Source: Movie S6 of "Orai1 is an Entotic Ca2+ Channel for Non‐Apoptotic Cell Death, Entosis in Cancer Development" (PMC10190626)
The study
Entosis is a process in which one living cell enters a neighbour of the same type, giving a cell-in-cell structure. The authors use the human breast cancer line MCF7, detached from its substrate to induce entosis, and test the part played by intracellular calcium, calcium channels and the cytoskeleton. They call the two partners the engulfing (outer) and invading (inner) cell.

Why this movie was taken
To follow one protein in live cells over the course of entosis. The cells stably express GFP-Orai1 (green), a tagged plasma membrane calcium channel; green shows where the protein is, not the calcium level. No drug treatment is stated. Single panel, one fluorescence channel, confocal; for live imaging, cells were embedded in 0.3% low melting agarose at 37 °C. The printed clock (h:min:s) runs from 0 to about 1 h 25 min; the frame interval for this movie is not stated. Scale bar 5 µm.

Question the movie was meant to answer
Where is GFP-Orai1 in each cell of a pair, and does its distribution change over time?

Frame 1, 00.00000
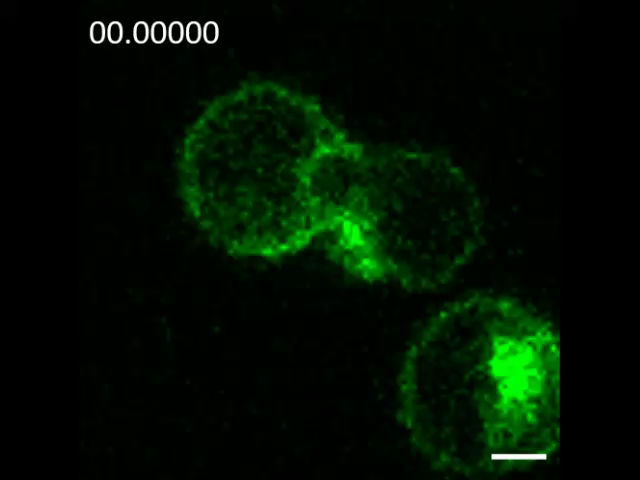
Two detached MCF7 cells are in early entosis, one apparently starting to push into the other. In entosis generally, E-cadherin junctions hold the partners together while RhoA/ROCK-driven actomyosin in the stiffer, invading cell powers its entry. Orai1 is the plasma membrane pore for store-operated calcium entry, opened by STIM1 when the endoplasmic reticulum loses calcium. Local entry could therefore tune myosin contraction, and the movie asks whether the channel itself becomes concentrated at particular sites.

GFP-Orai1 outlines each cell, as expected for a membrane channel. The contact is not flat: a rounded lobe a few micrometres across, continuous with the dimmer cell, indents its brighter-rimmed neighbour, whose edges flank it. I therefore read the dimmer cell as the invader and the neighbour as the engulfing cell, provisionally, with most of the invader still outside.

GFP-Orai1 is already uneven in the invader, with a strong patch on one side of the neck just behind the lobe and a faint distal rim. The patch could be channel clustered at the membrane, folded membrane, or an intracellular pool. The nearby third cell holds a large internal accumulation, probably secretory or recycling compartments, with no visible partner, so bright GFP-Orai1 alone does not indicate invasion.

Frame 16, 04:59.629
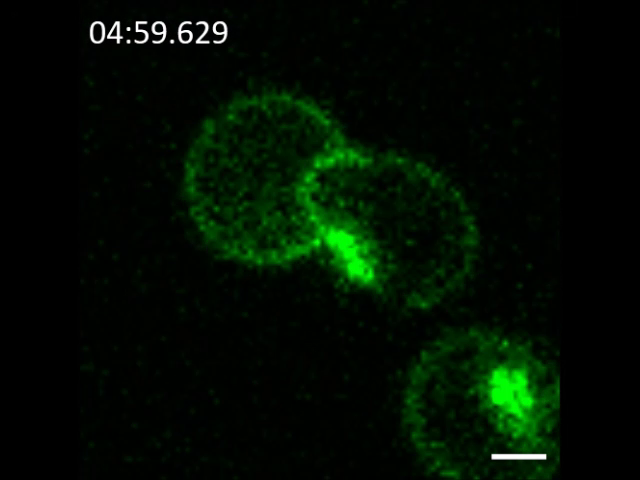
The invader's lobe opens broadly to its cell body rather than driving deeper. The lobe is pinched off by a narrow neck for the first minute and merges into a broad, smooth front by about two minutes. The contact itself stays about 7–8 µm wide and 3–4 µm deep, and most of the cell remains outside. A bleb whose neck relaxes as cytoplasm flows in could explain this; in MCF10A entosis the invading cell blebs extensively early on (PMC4091095). A shift in focal plane could contribute, since the third cell's profile also changes.

GFP-Orai1 stays concentrated beside the entry site, and the loose patch tightens into a compact band about 6 µm long, running back along the invader's flank from the engulfing cell's edge. It persists while the other membranes hold steady or dim, so it is not momentary flicker. The band is too thick for a single flat membrane, which favours folds or vesicles packed under the cortex. If these channels are at the surface, they could supply calcium to myosin locally, but GFP-Orai1 cannot show whether they are open.

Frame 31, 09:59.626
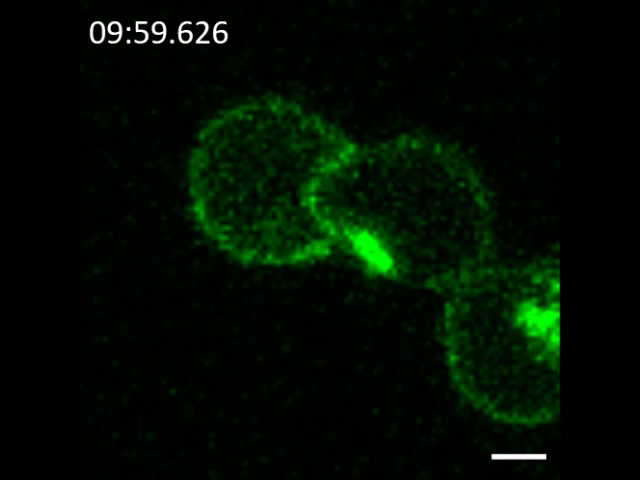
The invader's entry has stalled for now, while the third cell comes up against its rear. The lobe gains no clear depth in the engulfing cell over these five minutes. The third cell stays apart until about eight minutes, then closes the gap and by ten minutes adjoins the invader, whose outline reshapes. New cadherin adhesion could be drawing them together, though passive movement in soft agarose is also possible. Their border shows no strong GFP-Orai1 band, so cell contact alone does not quickly gather the channel.

GFP-Orai1 remains packed on the invader's flank, condensing into a slightly shorter, sharper band that now sits just behind the engulfing cell's edge. Its persistence while the cell changes shape suggests a stable cortical or subcortical pool, perhaps held by actin or membrane folds. At seven to eight minutes, a faint thread extends outward nearby and changes direction before disappearing, probably a filopodium or membrane tether. The third cell's internal pool dims and returns, most simply through a changing focal plane.

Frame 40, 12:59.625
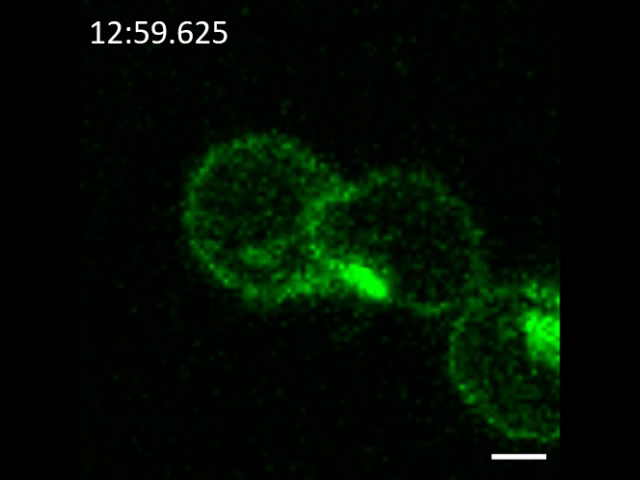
The invader still makes no headway, but the engulfing cell's rim now closes up against the GFP-Orai1 band. Its lip, separate from the brightest part of the band at ten minutes, meets it by twelve, and by thirteen a broad, diffuse GFP-Orai1 zone joins the two. The engulfing cell may be spreading along the invader's flank, or its margin may be tilting and folding. The contact has also become flatter and blurrier, so a more oblique optical slice could contribute. All three cells shift together, which is not entry.

The band itself remains about 5 µm long and turns with the invader, supporting an anchored pool rather than freely diffusing channel. Behind it, the invader's once-straight flank bows outward into a rounder profile, perhaps as cortical tension redistributes. A faint GFP-Orai1 patch appears inside the engulfing cell at thirteen minutes; this could be endosomal channel or grazed membrane, and one time point cannot establish internalisation.

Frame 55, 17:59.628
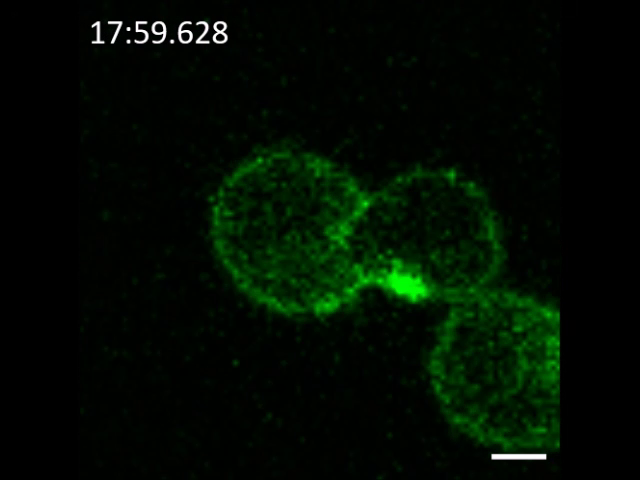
The invader still gains no depth, and the engulfing cell does not keep its apparent advance along the invader's flank. The broad GFP-Orai1 zone at its lip persists to about 14 minutes, then thins; by 18 minutes only a narrow bridge joins the lip to the band, above a concave notch. That weakens my reading of spreading and favours a transient fold or obliquely sliced margin. Both cells look rounder and the contact slightly narrower, perhaps because cortical tension is opposing adhesion, though a shifting focal plane could also alter these profiles.

The GFP-Orai1 band survives this remodelling, shortening slightly to about 4–5 µm and staying on the invader just outside the entry site, with no comparable enrichment across the contact itself. This strengthens the case for a retained pool, but it has not driven visible entry so far. The engulfing cell's internal patch does not persist, so I see no evidence of internalisation. The third cell's border shifts along the invader toward the band, while its internal pool fades, probably leaving focus.

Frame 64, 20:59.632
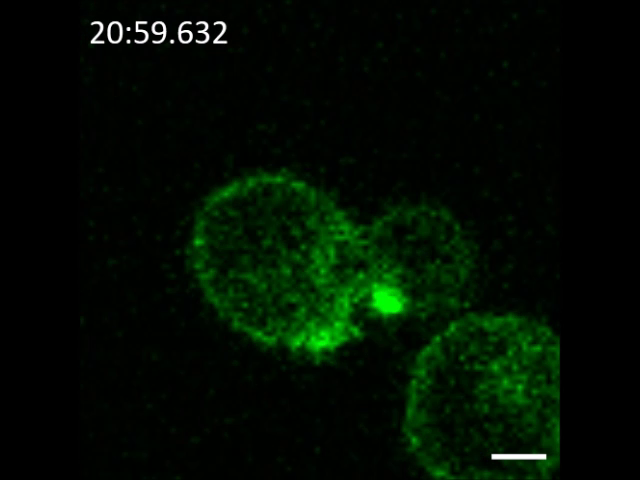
The engulfing cell is remodelling its margin beside the entry site. GFP-Orai1 collects along its lip by 19 minutes, a short projection appears there at 20, and by 21 the lip is a broad, ragged patch, separated by a deeper notch from the invader's band. This looks most like actin-driven ruffling or blebbing that folds membrane; extra membrane could brighten it without channel recruitment.

The invader's visible outline shrinks from roughly 13 to 10 µm across and its rim dims, while the contact becomes diffuse. That could mean cytoplasm moving into the engulfing cell, but no clearly enlarged lobe accounts for it, so tilting or an off-centre optical slice is more likely. GFP-Orai1 in its band stays bright but compacts to a rounder spot about 3 µm across, still just outside the entry site.

The third cell parts from the invader, opening a clear gap by 20–21 minutes, so in this plane at least their contact was not lasting, which weakens my suggestion of cadherin adhesion.

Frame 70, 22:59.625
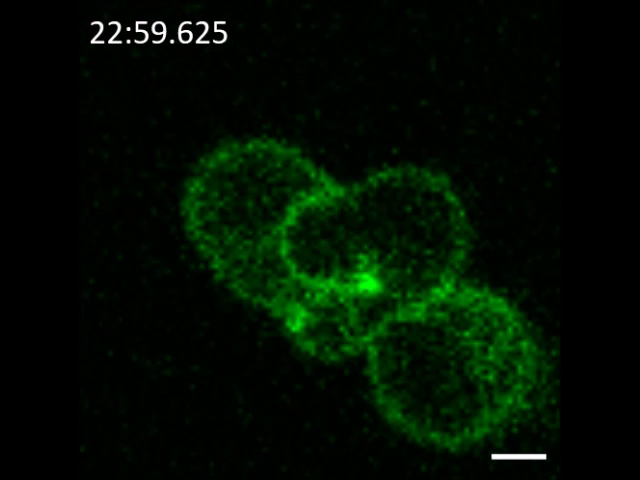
The invader is now clearly lodged in the engulfing cell. By 22 minutes its smooth, rounded front indents the partner by about 5 µm, and the engulfing cell's body curves around it as a thick crescent. All three profiles change within one minute, so a focal shift probably revealed much of this. That supports an off-centre slice at 21 minutes, and my "stalled" reading may have missed progress out of plane.

The engulfing cell's margin does change shape: its ragged lip extends under the invader with an angular projection at 22 minutes, then rounds into a lobe about 6–7 µm across by 23. This resembles a ruffle giving way to a bleb, perhaps pushed out by cortical pressure.

The invader's GFP-Orai1 spot persists at the neck, where that lobe now covers its flank, and fainter signal runs forward along the contact. The advancing front has only a modest rim, so the strongest pool sits behind it, near where constriction would act. The third cell touches the invader again.

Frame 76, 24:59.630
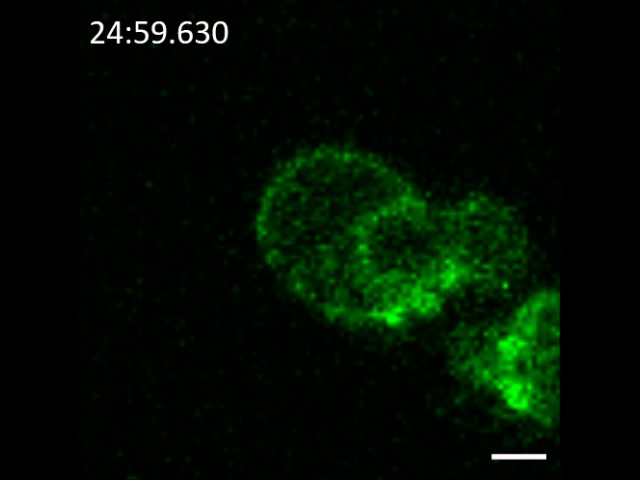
The engulfing cell pulls in the rounded lobe beneath the invader. By 24 minutes the lobe is replaced by a thick GFP-Orai1 band about 8 µm long, running from the engulfing cell's lip to the invader's neck. Loss within a minute fits a bleb retracting as actomyosin rebuilds beneath its membrane, and the collapsed, folded membrane could account for much of the band. The invader's older neck pool merges with it, so at this resolution I can no longer assign the enrichment to the invader alone.

The invader is pinched between an inner lobe and a smaller outer portion at 24 minutes, consistent with constriction at the entry site, though its front gains little clear depth. By 25 minutes the band is dimmer and more broken, and haze fills the outer portion, suggesting a grazing slice; neither channel dispersal nor further entry can be inferred from this.

The third cell separates again. As the whole group shifts between 24 and 25 minutes, a bright GFP-Orai1 band appears on its side facing the pair, with a dim lobe bulging beyond it. This looks more like cortex beneath a bleb than its internal pool returning to focus, although a changed slice could contribute.

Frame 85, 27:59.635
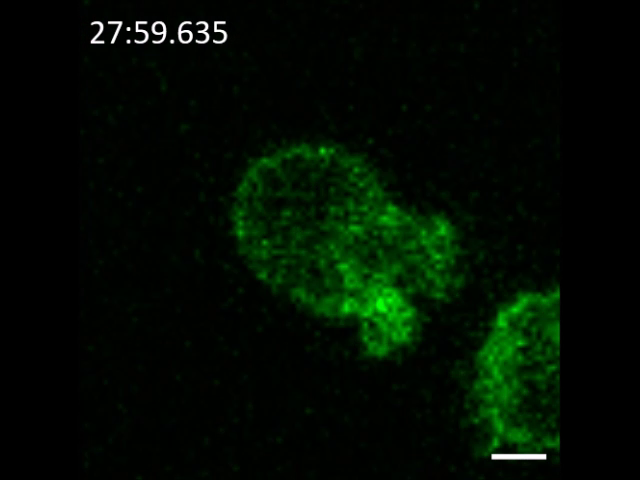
The entry site pushes out a second rounded protrusion, so cortical blebbing probably recurs there. A small bulge shows beside the neck by 26–27 minutes, then becomes a distinct lobe about 5 µm across by 28. In blebs generally, pressure inflates membrane where the cortex weakens or detaches, so contraction around the neck could be driving this. The lobe may belong to the engulfing cell's lip or the invader's flank; their membranes cannot be separated here.

GFP-Orai1 from the earlier band gathers into a bright patch at the lobe's base and partly fills the lobe. Its persistence at this site argues against dispersal at 25 minutes, although folded membrane could still explain the brightness.

The invader's outer portion shortens from about 9 to 5 µm, and the pair becomes more compact, consistent with further entry. But its inner outline blurs instead of visibly enlarging, so tilt remains possible. The third cell stays separate.

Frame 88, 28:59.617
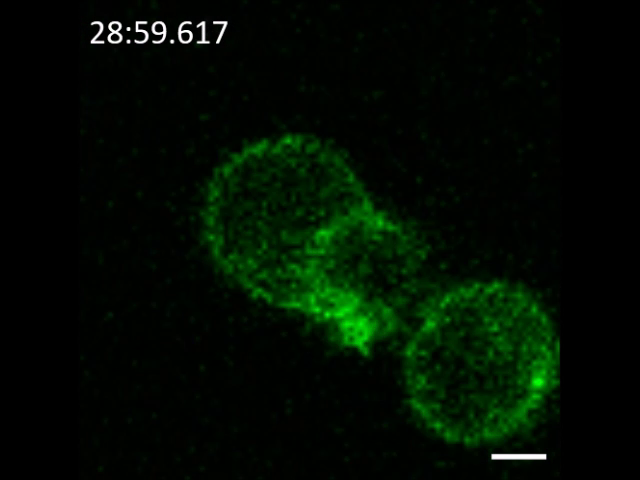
The invader is still partly engulfed. Its curved front reappears about 4 µm inside the engulfing cell's mouth, similar to its depth at 22 minutes, with a dim outer portion still exposed. The blur at 28 minutes therefore came largely from an oblique slice, and the shorter outer portion I took as possible further entry does not hold up as progress. The third cell's crisp, nearly complete ring also points to a focal shift.

The second lobe beside the neck has collapsed within a minute into a dense, tapering GFP-Orai1 patch with a pointed tip. Its speed and shape resemble the earlier loss at 24 minutes, so a second bleb retraction is likely, with actomyosin probably drawing slack membrane into folds, although refocusing could exaggerate the change.

GFP-Orai1 again forms a band about 6–7 µm long on this side of the neck, far brighter than the invader's front or the opposite lip. The pool thus keeps its place at the entry site as the membrane remodels, but which partner owns it remains unresolved.

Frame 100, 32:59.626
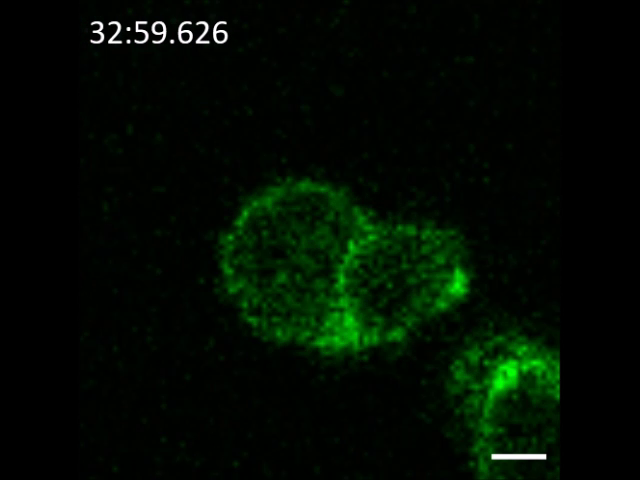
The invader is still mostly outside its partner, and a second GFP-Orai1 pool now appears at its rear. After two minutes of blurred contact, the invader resolves by 32 minutes as a rounded cell about 11 µm across, its smooth front only shallowly indenting the engulfing cell. So much of the earlier exposed portion was probably out of plane, and its apparent shortening was not entry.

GFP-Orai1 is faintly raised at the invader's tapered rear at 32 minutes, then forms a bright cap 2–3 µm long by 33. In entosis generally, actomyosin accumulates in the invader's rear cortex to drive it inward (PMC4091095), so channel there could supply calcium near myosin. A membrane fold or a shift in focus could also explain one bright time point.

The entry-site pool compacts by 32 minutes, then dims and spreads while staying at the lip. The third cell moves away, leaving the invader's rear free of visible contact, so that contact is not sustaining the cap. By 33 minutes it bears a dim, bleb-like lobe outside a bright GFP-Orai1 band about 6 µm long. A locally bright rim is therefore not peculiar to an invader's rear.

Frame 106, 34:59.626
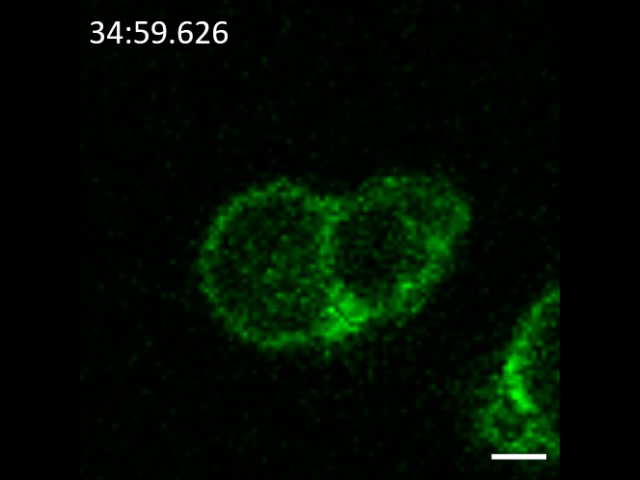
The invader's rear is reshaping, and its GFP-Orai1 cap does not last as a compact spot. By 34 minutes, the channel forms a streak along the flank beneath the tapered rear. By 35 minutes it is a broader, patchy band reaching toward the neck, while the rear swells into a blunt, dimly filled lobe. This fits a bleb or relaxing rear cortex unfolding membrane, though a grazing slice could also produce the haze. The cap at 33 minutes therefore looks more like a passing fold or local cluster than a stable contractile pole, but the rear half remains enriched.

The invader gains no depth: its curved front flattens by 35 minutes, and its visible profile enlarges from about 11 to 13 µm, so focus or tilt has probably changed too. The entry-site pool sharpens at 34 minutes, then becomes broader and dimmer without leaving the neck. GFP-Orai1 is thus higher at the neck and rear than along the advancing front, although membrane folding remains an alternative to recruitment.

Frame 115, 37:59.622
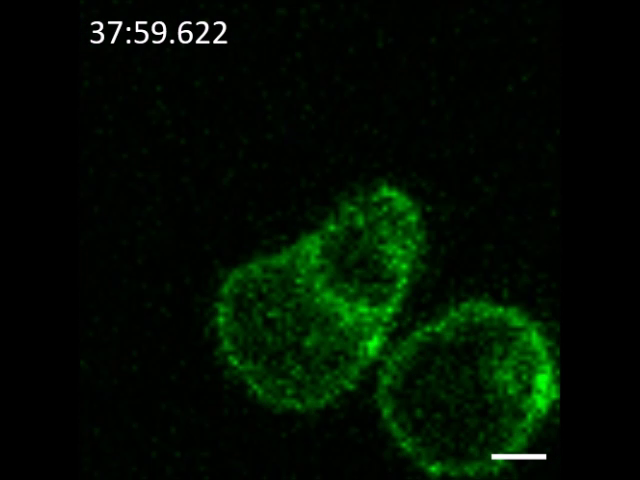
The engulfing cell's margins close onto the invader's flanks, but the invader goes little deeper. From 36 to 38 minutes the notch on the far side of the pair smooths out and both margins run onto a narrower invader, about 9–10 µm across. Its front still bows in only about 2–3 µm. Adhesion spreading along the flanks could explain the closure, but the pair also turns, so tilt could mimic it.

At 37 minutes the invader's rim is distinct from the GFP-Orai1 pool, which sits outside it in the engulfing cell's lip. At least part of the pool therefore now appears to belong to the engulfing cell, contrary to my first assignment. By 38 minutes it is broader and dimmer, with a small bright spot at the lip's outer edge.

The third cell carries a bleb-like lobe at 35–36 minutes, with bright GFP-Orai1 at its base at 35, and the lobe is gone by 37. Blebbing and local brightening are thus probably not specific to entry, strengthening the membrane-folding alternative.

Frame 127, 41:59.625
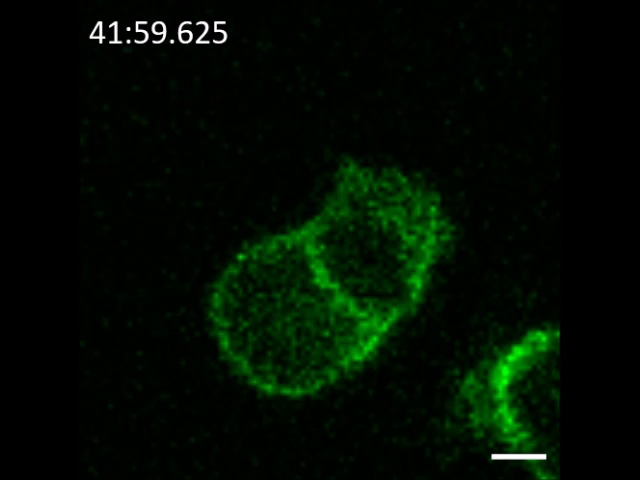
The engulfing cell keeps its grip on the invader but does not draw it deeper. From 39 to 42 minutes its margins flank the invader, whose front bows in by only about 2–3 µm. By 42 minutes the invader's rear broadens into a hazy, ragged-edged lobe. The closure of the margins at 38 minutes therefore did not lead to visible progress. At 39 and 42 minutes the rear haze is roughly three to four times brighter than a dark round area just behind the front. The nucleus probably lies forward, with GFP-Orai1 in internal membranes filling the cytoplasm behind it. The ragged edge could still be a bleb or a changing slice.

By 42 minutes a sharp contact line separates the invader from the GFP-Orai1-rich wedge in the lip, strengthening its assignment to the engulfing cell. The invader's outer flank also carries a thick GFP-Orai1 band, most evident at 40–41 minutes.

The third cell, moving away, bears a large lobe with its own rim at 41 minutes, dimmer by 42, most likely a bleb. GFP-Orai1 still lines the cell body beneath it, suggesting some channel stays near the old cortex, unless the bleb merely overlaps the cell edge.

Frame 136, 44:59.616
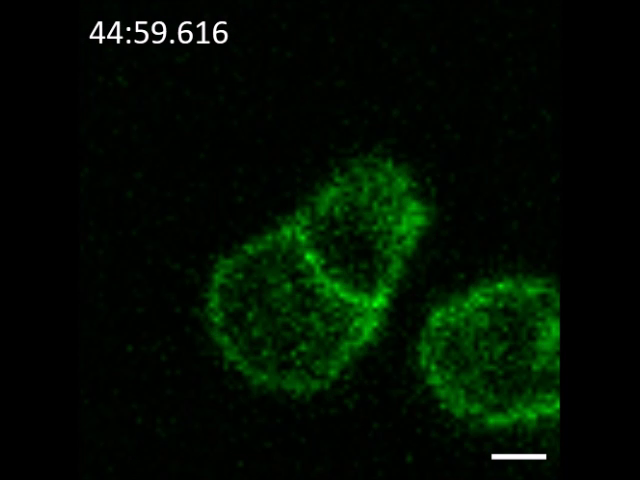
The invader rounds up its rear and narrows without going deeper. Its ragged rear corner shows as a small knob at 43 minutes and is absorbed into a smooth dome by 44, while the exposed part slims by roughly 2 µm by 45. Bleb retraction and renewed cortical tension could explain this. The haze filling the dome outlasts these shape changes, which favours channel in the cytoplasm behind the nucleus over a passing grazing slice. The front still bows in only about 2–3 µm, so any tightening has not become visible entry.

The engulfing cell's GFP-Orai1 wedge condenses at its lip by 43 minutes and remains at the junction with the contact line. A second patch brightens on the invader's rear flank by 45, again behind the front rather than along it.

The third cell's broad bleb changes to a hooked projection with a dim skirt at 43 minutes; both are gone by 44. Its bright rim then becomes dimmer and more even, suggesting folded or overlapping membrane rather than lasting channel retention. It also shifts back toward the pair, so its departure was temporary.

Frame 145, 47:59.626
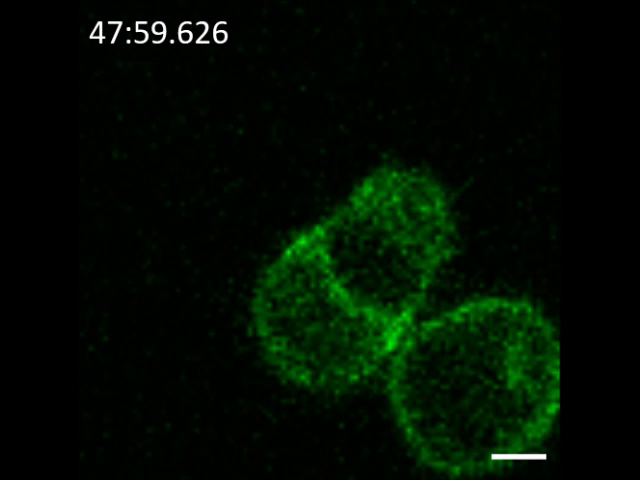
The third cell reaches the pair again, this time against the engulfing cell's lip, while the invader makes no lasting headway. Its front bows in more deeply at 46 minutes, then flattens by 47. The engulfing cell's profile shrinks from about 16 to 13–14 µm as the third cell's widens to about 16 µm and its internal pool reappears, so tilt or focus probably contributes.

The third cell closes a gap of about 3–4 µm between 45 and 47 minutes. New adhesion or passive drift could explain the meeting. GFP-Orai1 was already enriched in the lip wedge, so this contact did not create it; the wedge tightens into a streak by 48 minutes, where overlapping membranes could add brightness. The opposite lip also brightens, placing GFP-Orai1 at both edges of the contact.

The invader's rear-flank patch spreads by 47 minutes and is lost by 48, weakening the idea of a stable rear pool. A faint thread beside the rear at 48 minutes may be a filopodium or membrane tether.

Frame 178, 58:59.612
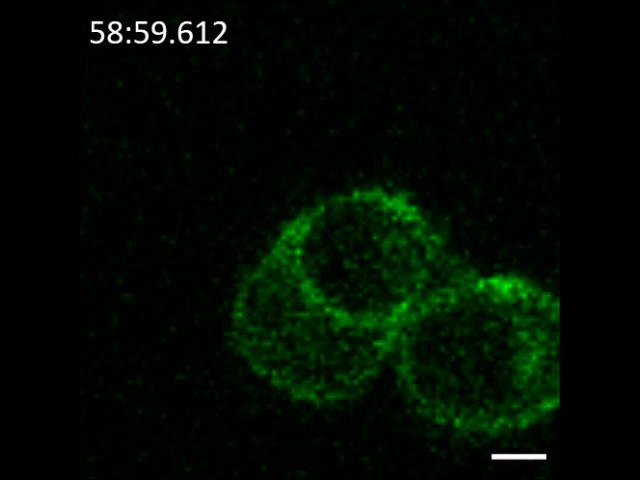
The invader makes its first clear advance, then gives part of it back. Its front deepens from about 2 µm at 48 minutes to nearly 6 µm at 50 and 6–7 µm at 51–57, while the engulfing cell becomes a crescent. Cytoplasm ahead of the front thins from about 8 µm at 49 minutes to 6.5 µm at 54–56. Agreement between these changes over several minutes favours real entry, with actomyosin pushing from behind and junctions spreading along the flanks as possible causes. By 59 minutes the cup is about 5 µm deep and the cytoplasm ahead is 9 µm thick, so the front has probably slipped back; the third cell pressing on the lip or a tilted slice could contribute.

GFP-Orai1 loses its dense streak at the lip and instead lines the contact nearly continuously, thickening near the edges. Two apposed membranes could account for this without recruitment. From 56 to 59 minutes the invader's rear rim is also brighter.

A ragged bridge, perhaps a bleb or tether, links invader and third cell at 50–51 minutes, then disappears as they part. The third cell returns by 59 with its brightest rim patch away from the contact, so its GFP-Orai1 clustering does not mark adhesion.

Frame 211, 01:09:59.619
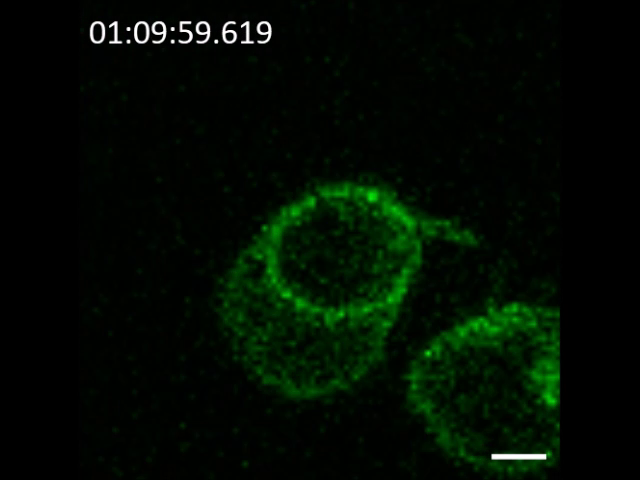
The invader loses ground before pushing in again. At 60–66 minutes its front sits farther from the engulfing cell's opposite side, with 9–10 µm of cytoplasm ahead, and the cup is only about 4–5 µm deep. From 67 minutes the front moves forward, and by 70 the cup is about 6 µm deep with 8 µm of cytoplasm ahead. The engulfing cortex pushing back, or adhesion giving way, could explain the retreat before contractility regains the lead. Tilt may contribute, but the change is smooth over several minutes.

By 70 minutes GFP-Orai1 rings nearly the whole invader, and even the exposed rear is about twice as bright as the engulfing cell's free rim. Two apposed membranes could brighten the contact, but at the rear the invader may itself carry more surface channel, unless a thin engulfing margin covers it. The rear is now the brightest part of the ring and has risen since 66 minutes while the front has not, an early sign of bias toward that side.

The third cell moves away after 60 minutes; a faint strand spans the gap at 64–68. By 70 a free-ended projection about 5 µm long extends from the invader's rear flank, possibly a broken tether or a new protrusion. The third cell's brightest rim patch changes sides, arguing against fixed clustering.

